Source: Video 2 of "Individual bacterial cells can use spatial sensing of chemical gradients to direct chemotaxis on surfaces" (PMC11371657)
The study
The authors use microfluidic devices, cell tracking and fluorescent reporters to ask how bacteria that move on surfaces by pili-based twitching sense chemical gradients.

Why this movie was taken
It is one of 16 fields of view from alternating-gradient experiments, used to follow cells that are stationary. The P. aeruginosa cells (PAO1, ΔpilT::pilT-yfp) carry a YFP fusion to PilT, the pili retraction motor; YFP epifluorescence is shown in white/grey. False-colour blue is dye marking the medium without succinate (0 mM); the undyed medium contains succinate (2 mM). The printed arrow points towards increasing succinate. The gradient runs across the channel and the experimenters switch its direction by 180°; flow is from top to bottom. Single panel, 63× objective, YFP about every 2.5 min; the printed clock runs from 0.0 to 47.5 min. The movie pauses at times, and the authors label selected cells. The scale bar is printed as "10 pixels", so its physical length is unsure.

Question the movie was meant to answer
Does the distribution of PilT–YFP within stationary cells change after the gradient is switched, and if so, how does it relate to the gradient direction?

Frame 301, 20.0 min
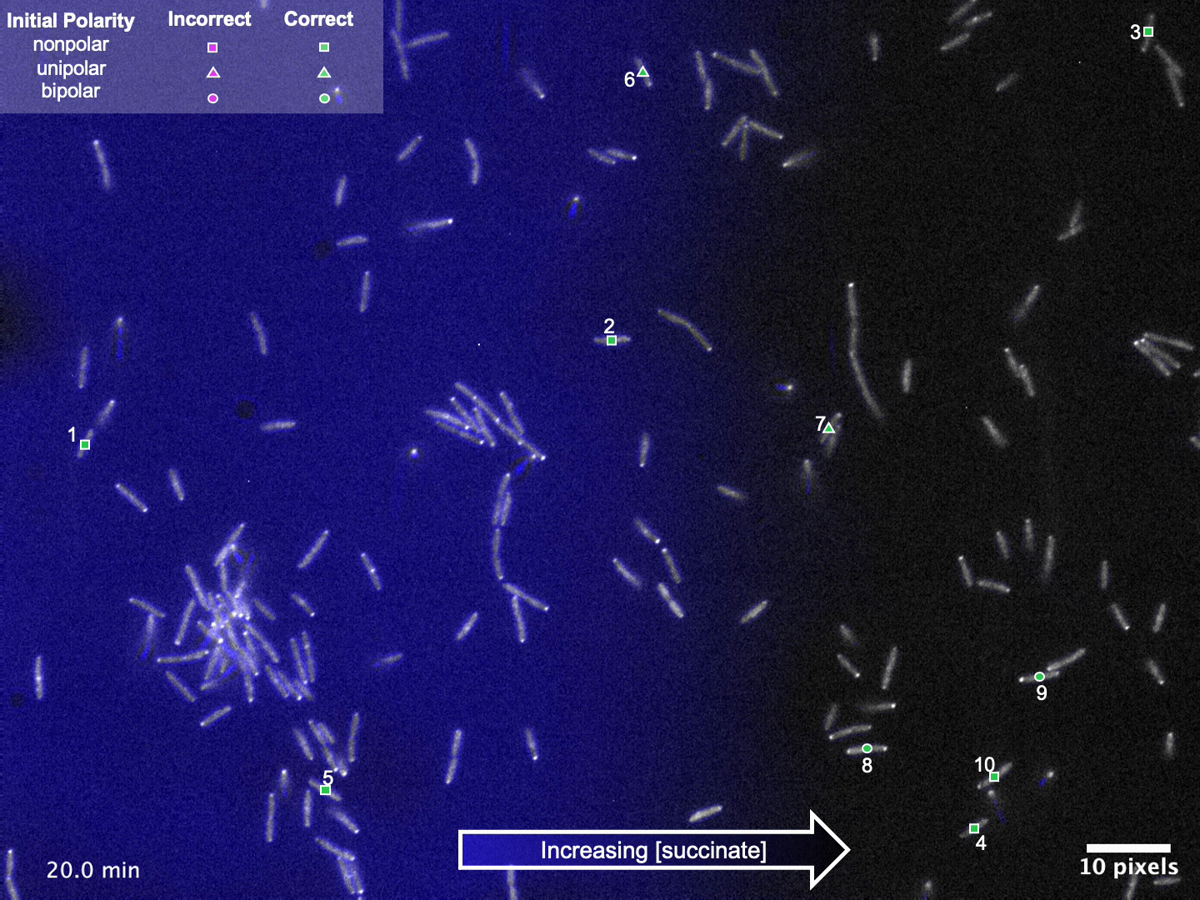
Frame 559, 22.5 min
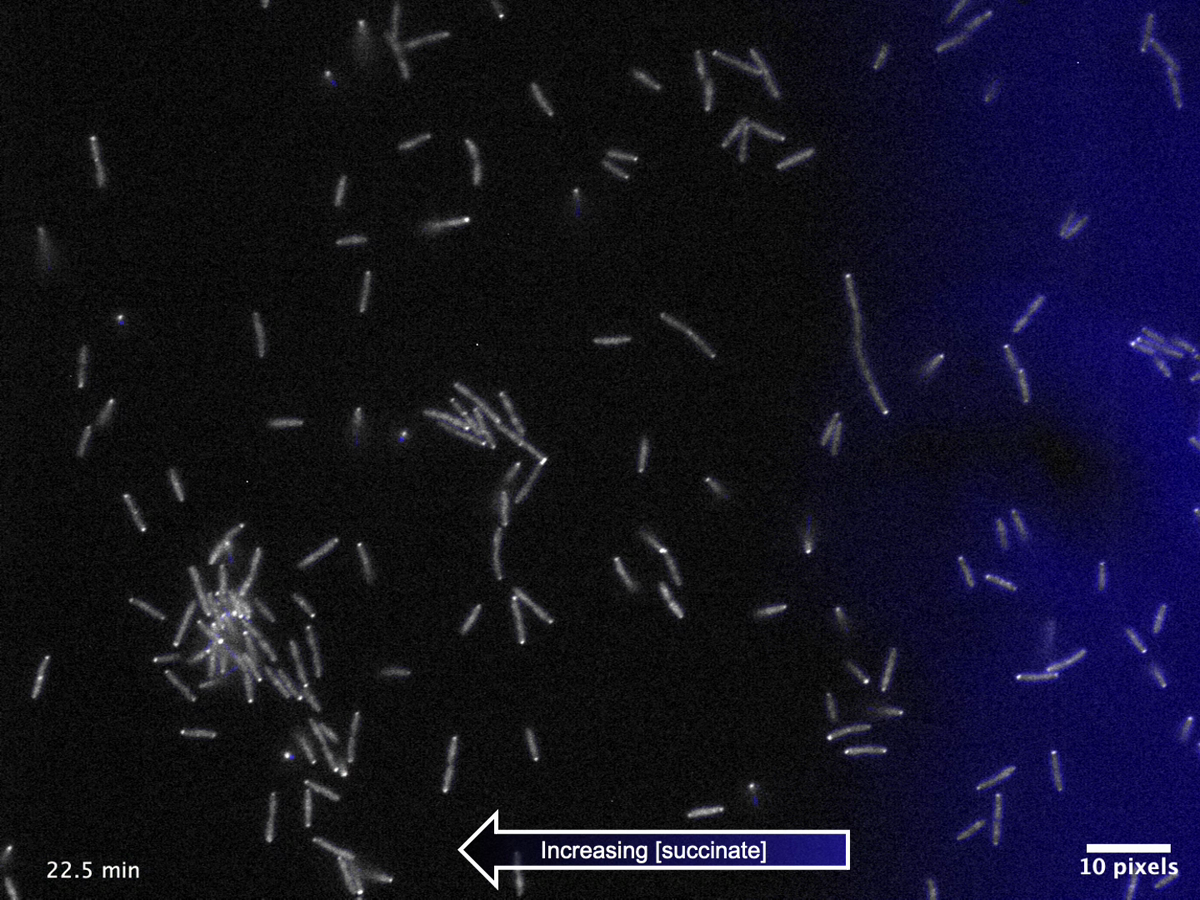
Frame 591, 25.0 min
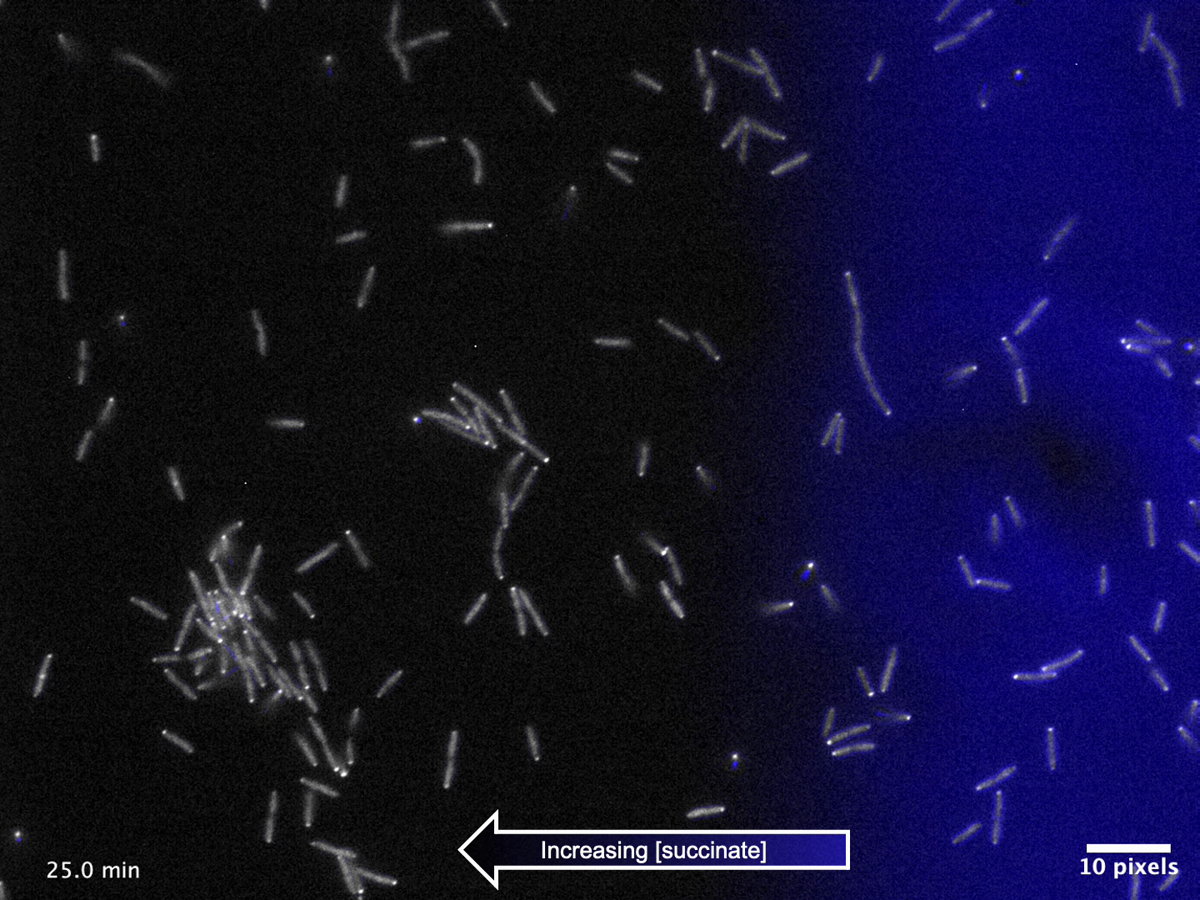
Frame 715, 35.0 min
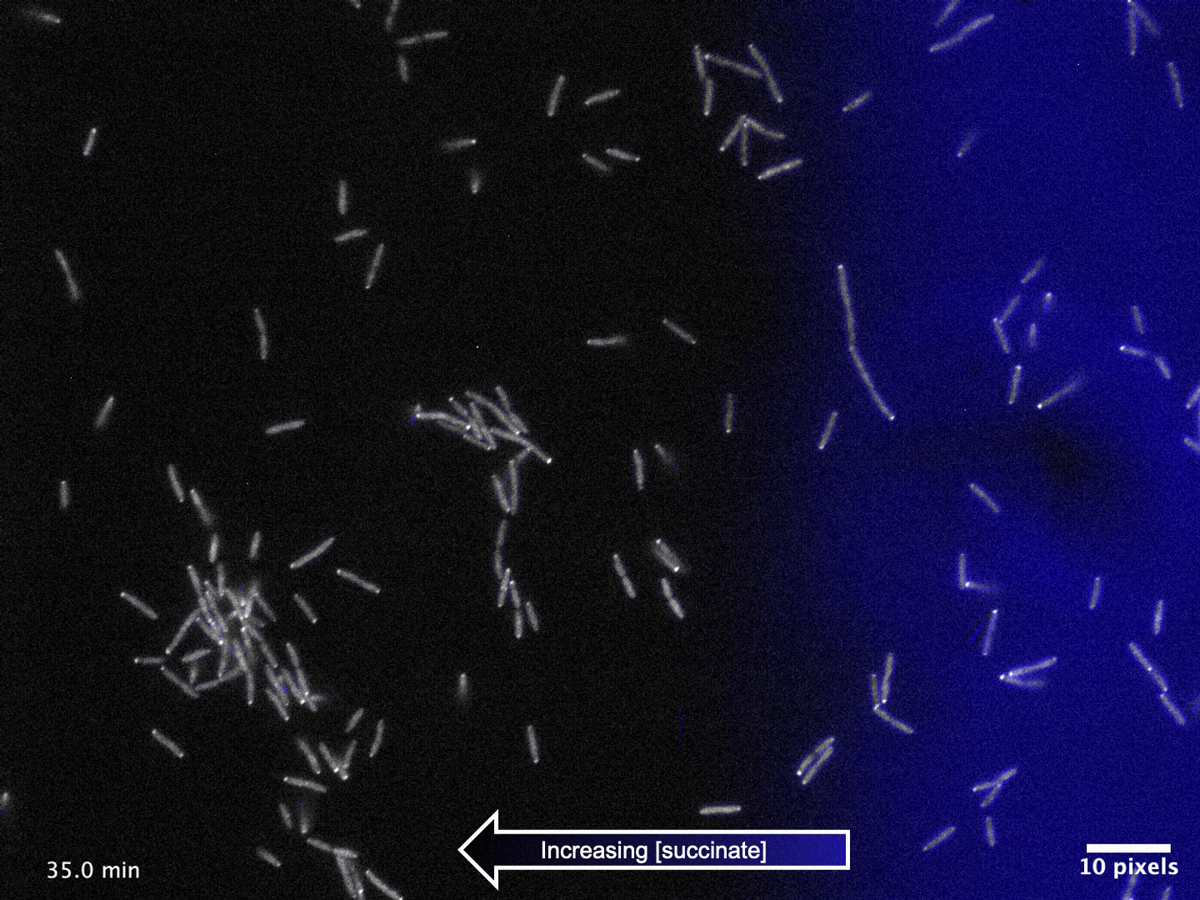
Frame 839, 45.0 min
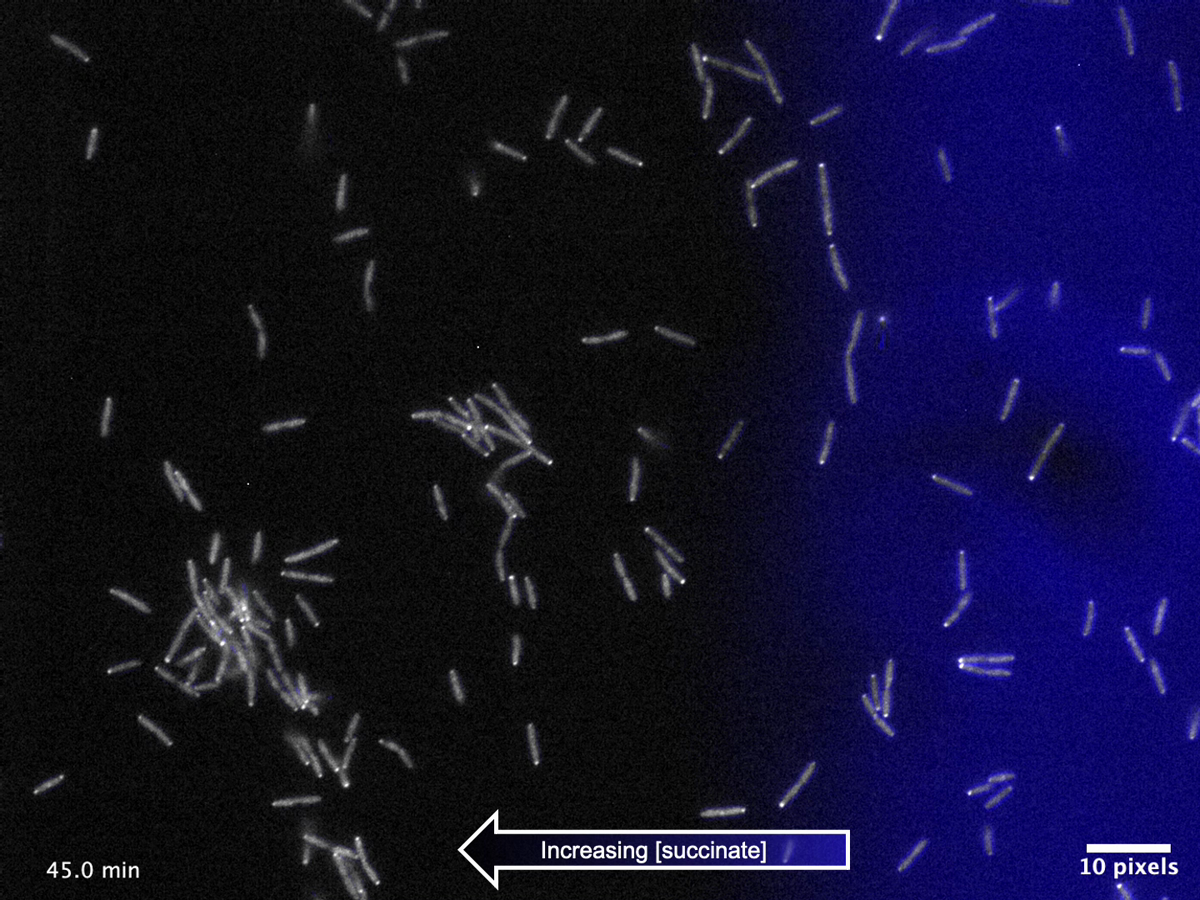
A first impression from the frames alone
A nearly stationary cell gains a PilT focus at its new up-gradient pole, and cells on both sides of the field shift in the same spatial direction. Seen: cell 2 has no dominant PilT–YFP focus before the switch. It shows an up-gradient focus by 27.5 min with almost no displacement and keeps it to 47.5 min. Cells 1 and 6, which gained succinate, and cell 7, which lost it, shift toward the same spatial direction. Inference: a cell that only read succinate rising or falling over time should respond oppositely on the two sides, so comparison along a micrometre-scale body fits better. Established: swimming bacteria usually compare concentrations over time. Limits: only a few cells shift, many do not, and growth toward division could also add a polar focus.

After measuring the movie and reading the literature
Stuck bacterium moves pilus motor toward new food
A nearly motionless bacterium builds up its pilus-retraction motor at the end facing the new food source after the food gradient is flipped, which is the headline result of the paper the movie comes from.

First, what went against the finding: when I measured low-displacement cells without using the authors' labels, their average PilT polarity did not shift detectably after the switch (six movies, 139 track segments before and 148 after; +0.04, CI -0.06 to 0.14). On the succinate-gaining side, where cell 2 sits, it was -0.01. Most stationary cells do not respond, so the test is weak, but it does not support 'cells on both sides shift' as a statement about stationary cells in general. In this movie 3 of 7 stationary cells followed through the switch went the expected way; over six movies it was 28 of 38, with regression to the mean not excluded.

Cell 2 itself is real. PilT marks the leading pole of twitching cells. Before the switch neither of its poles stands out (left pole/mid-cell 0.74-1.08). At 27.5 min the newly up-gradient left pole reaches 1.63 while the centroid has moved about 4 px, and the focus lasts with dips to 47.5 min. Of the three companions only cell 7 makes a lasting swap. Cell 1's focus is clear in two frames, and cell 6 had been moving.

Across all isolated cells, moving ones included, polarity does follow the gradient: 189 of 543 track segments point to the coming high-succinate pole before the switch and 384 of 670 after it, with similar shifts on gaining and losing sides. The shift follows the printed arrow in 6 of 6 movies, and comparing early and late pre-switch frames gives no such change. This shows chemotaxis. It cannot show spatial sensing, because moving cells could compare over time.

The evidence that stationary cells choose direction is the authors' hand classification: 148 of 171 events correct, including 39 of 51 with rising and 100 of 110 with falling succinate. Comparison along the body is their inference; a strictly temporal sensor would give equal correct and incorrect events, not opposite ones. Growth or chance remains possible for cell 2, which lengthens by about 30%.

Cell 2 is near the dye edge only before the switch. Afterwards it is about 28 um from the front where displayed dye is zero, so whether it read the settled gradient or the passing front is untested; the display is clipped.

The finding is the paper's own: Fig. 4 counts such events (45 to 8 for initially nonpolar cells), Fig. 5b shows one, and cell 2 is labelled nonpolar and correct in the movie. A later review repeats it. Nothing is left as new.

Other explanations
1. Chance or growth-linked focus in cell 2 (0.3). For: about 30% lengthening, mid-cell spots at 7.5-12.5 min, right pole up at 47.5 min, spontaneous events in Fig. 3e, and the null mean in unselected stationary cells. Against: timing, the pole chosen, the paper's 148:23.

2. Temporal-only sensing (under 0.1). The paper's prediction for stationary cells is equal correct and incorrect events, not opposite shifts on the two sides as the first reader wrote. My all-cell shift does not test this, because moving cells could use time.

3. Reading the passing front during the swap, not the settled gradient (0.15). For: the dye front moves from about x 1000 at 22.5 min to about 840 at 25 min; cells 1, 2, 5 and 6 end where displayed dye is 0. Against: the display is clipped; Fig. 5 shows responders near the plateaus.

4. Bleaching, focus or marker artefact (under 0.05): ratios are normalised to mid-cell and marker frames are excluded.

5. Fixed flow or optical bias: the direction of the shift follows the printed arrow in 6 of 6 movies, with both arrow directions. A slight tendency for poles to point to the field centre exists before (3 of 4 movies) and after the switch (4 of 4), so half-field absolute polarity is less safe than the change.

6. Selection of labelled cells: real for the labels, does not apply to the all-cell measure.

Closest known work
PMC11371657 (opened): the source paper. Same movie, same cell label, same inference, 171 events; nothing in the finding is left as new.
PMC12632253 (opened at passages): 2025 Pil-Chp review, restates this result and leaves open whether it is the sole mechanism.
PMC10519157 (opened at passages): PilG/PilH control polarisation in mechanotaxis; same machinery, mechanical cue.
PMC4758948 (abstract only): Synechocystis cells with type IV pili sense light direction; different organism and cue.
PMC9734745 (abstract only): twitching towards antibiotics; no PilT focus or switch in the abstract.

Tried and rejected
Crops in a check were misplaced by the title band and redone. A check was a syntax error. Automatic event counts in stationary tracks: the first missed cell 2; the second found it but kept 33 tracks, with 3 up and 3 down events for the real switch and 1 up, 1 down for mock, so it is uninformative, and its gain/loss cut misplaced cell 2. A check's frame-level means counted cells repeatedly and made Video 1 look unflipped; per-track means in a check give a small shift the expected way (0.20, CI 0.03-0.36). In a check I set the direction of Videos 4 and 11 from the legend's dye rule, which gave shifts the wrong way; the arrows in the same picture show the rule does not fit these two files, and a check uses the arrows. The change was made after seeing the result, but rests on the printed arrow. Video 3 stationary cells on the gaining side went against the reading (-0.25, CI -0.49 to 0.00), and Video 1 stationary cells leaned against it (-0.16, CI -0.39 to 0.07).

